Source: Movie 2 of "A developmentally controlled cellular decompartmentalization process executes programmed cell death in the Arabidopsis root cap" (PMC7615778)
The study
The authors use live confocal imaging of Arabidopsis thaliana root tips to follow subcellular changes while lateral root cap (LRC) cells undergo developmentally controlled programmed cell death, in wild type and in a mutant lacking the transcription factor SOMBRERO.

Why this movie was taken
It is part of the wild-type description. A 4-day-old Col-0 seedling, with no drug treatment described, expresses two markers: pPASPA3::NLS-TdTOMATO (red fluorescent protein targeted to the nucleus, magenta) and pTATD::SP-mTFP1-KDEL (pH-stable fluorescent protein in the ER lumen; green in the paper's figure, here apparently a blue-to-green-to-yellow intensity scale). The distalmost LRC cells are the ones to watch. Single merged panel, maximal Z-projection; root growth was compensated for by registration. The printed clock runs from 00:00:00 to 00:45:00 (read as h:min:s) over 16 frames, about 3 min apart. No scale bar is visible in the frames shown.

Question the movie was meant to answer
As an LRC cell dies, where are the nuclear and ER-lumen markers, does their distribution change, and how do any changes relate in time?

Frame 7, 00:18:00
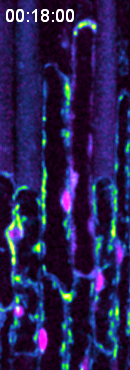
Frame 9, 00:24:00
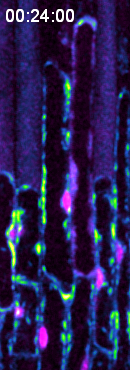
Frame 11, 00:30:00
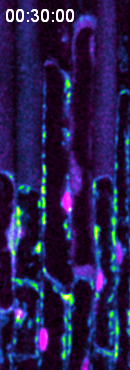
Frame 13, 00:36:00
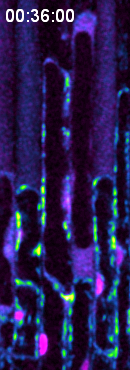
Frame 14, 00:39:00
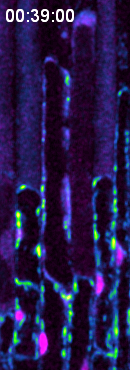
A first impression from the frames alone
Mixed cytoplasm pools at both ends while the closed vacuole retracts along the long axis. Seen: from 00:27 to 00:36 a homogeneous pool carrying both markers deepens at the rootward end, and a smaller one forms at the shootward end. The pools have smooth, curved vacuolar boundaries and do not obviously dim. At the same time the side layers and the swollen nuclear remnant fade away. Inference: cytoplasm drains from the sides, water moves from vacuole to cytoplasm, or both. If ions equilibrate across a leaky plasma membrane, trapped protein could draw water into the cytoplasm at the vacuole's expense. Loss of the actin cortex that holds cytoplasm along the sides is an alternative. This is a distinct phase between nuclear/ER mixing and rupture, clear in one cell and only suggested in the leftmost one.

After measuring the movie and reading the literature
Cytoplasm gathers at cell ends before vacuole bursts
In one of about nine dying root cap cells looked at, the mixed cell contents gathered in pools at both ends during the last minutes before the vacuole broke, while the vacuole became shorter without measurably losing area in the flat image.

The tests that would settle the cause (3D vacuole volume, a tonoplast marker, changed osmolarity, an actin reporter) cannot be run on these movies. What follows is about geometry in one cell.

In this cell the nuclear marker spills at about 00:12, and both markers sit in a thin layer around an intact vacuole. Little changes for 15 minutes. Then, over 00:27-00:36, mixed cytoplasm gathers at both ends: the rootward pool deepens from 2 to 25 rows, the shootward from 6 to 18, without dimming (seen). By the next frame protein is inside the vacuole. The observation is real.

It is not general. Two deepening pools appear in 1 of about 9 wild-type dying cells judged by eye, and in none of the five other movies. Movie 5 has one cell with a growing shootward cap only. Movie 3 shows shallow crescents, Movie 4 collapses within about one frame, and the smb-3 movie shows none.

The reader offered drainage from the sides, water movement, or both. Drainage is favoured. The end share of red rises from one third to two thirds; the vacuole shortens 13% while its apparent width rises 19%, so projected area is not reduced. In Movie 5, over the one clean interval, the cap gains green as the sides lose it and vacuolar red does not concentrate (58.0 to 55.3).

Several measurements weaken this. The summed red, flat during pooling, jumps at nuclear release and falls 27% across rupture, so it is a poor measure of mass. Lumen area dips 5% before recovering. Fading sides inflate width, and depth is hidden. In Movie 5, green begins to enter the vacuole by frame 3. A modest water shift therefore remains possible. Loss of wall support, membrane tension or vacuole pressure are guesses.

At 00:39 the rootward pool has gone while the shootward cap persists, which hints, without proving, that the barrier opened nearer the rootward end.

The source passages read, and Figs 1, 2 and 8, describe no pooling. Figs 3-7 were not viewed and supplementary images could not be displayed. The nearest paper opened shows enlarged homogeneous cytoplasm beside a shrunken vacuole in dying rice cells; lace plant vacuoles swell and displace the nucleus before rupture. What is left as new is the two-ended shape in one root cap cell: a new case of a known kind.

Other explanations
1) Vacuole loses water to cytoplasm (Donnan-type swelling), about 20%. For: the vacuole shortens; the area dips 5% in frames 9-11; depth is unmeasured. Against: area recovers, pools do not dilute, and vacuolar RFP does not concentrate in one Movie 5 cell. 2) The vacuole swells and displaces cytoplasm, about 12%. For: width +19%; W squared x L rises 24% if round. Against: roundness is unmeasured and width is biased upward. 3) Tilt, drift, focus or a neighbour in the projection, about 5%. Against: both ends of one cell, both markers, sharp edges, rootward wall fixed while the vacuole boundary moves. 4) Slow leak into the vacuole: disfavoured, lumen flat through frame 13. 5) Gravity: disfavoured because pools form at both ends.

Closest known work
Nearest: PMC4802709 (opened by passages): dying rice sheath cells show homogeneous fluorescein in an enlarged cytoplasm beside a shrunken vacuole before rupture. Same: homogeneous, enlarged cytoplasm before rupture. Differs: wounding or rice blast, small-molecule dye, read as vacuole shrinkage. Also PMC3466136 (opened by passages): lace plant vacuole swells and displaces the nucleus before tonoplast rupture; no two-ended pooling in passages read. PMC7615778 (source, passages) and PMC10980337 (commentary, read whole): no such step. What is left as new: the two-ended geometry, and shortening without loss of projected area, in one developmentally dying root cap cell. Fendrych et al. 2014 (Curr Biol; introduced ToIM) did not turn up and was not read; it may show this.

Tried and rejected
Lumen thresholds 60 and 75 fragmented the mask, so half-maximum edges were used. Per-frame lumen median as background jumped at frame 11 (29 instead of 21); fixed backgrounds were used. Treating summed red as conserved mass was dropped as proof because it changes at nuclear release and at rupture. mTFP amounts were not derived (nonlinear colour scale). The left neighbour, 3 frames after nuclear release, has no pool, but recording ends before collapse. The leftmost cell suggests nuclear swelling and a rootward pool but is cut by the image edge. A second Movie 5 cell keeps a bright shootward tip, but thick tips exist in living cells. Neither the left neighbour nor the leftmost cell is in the count of nine.

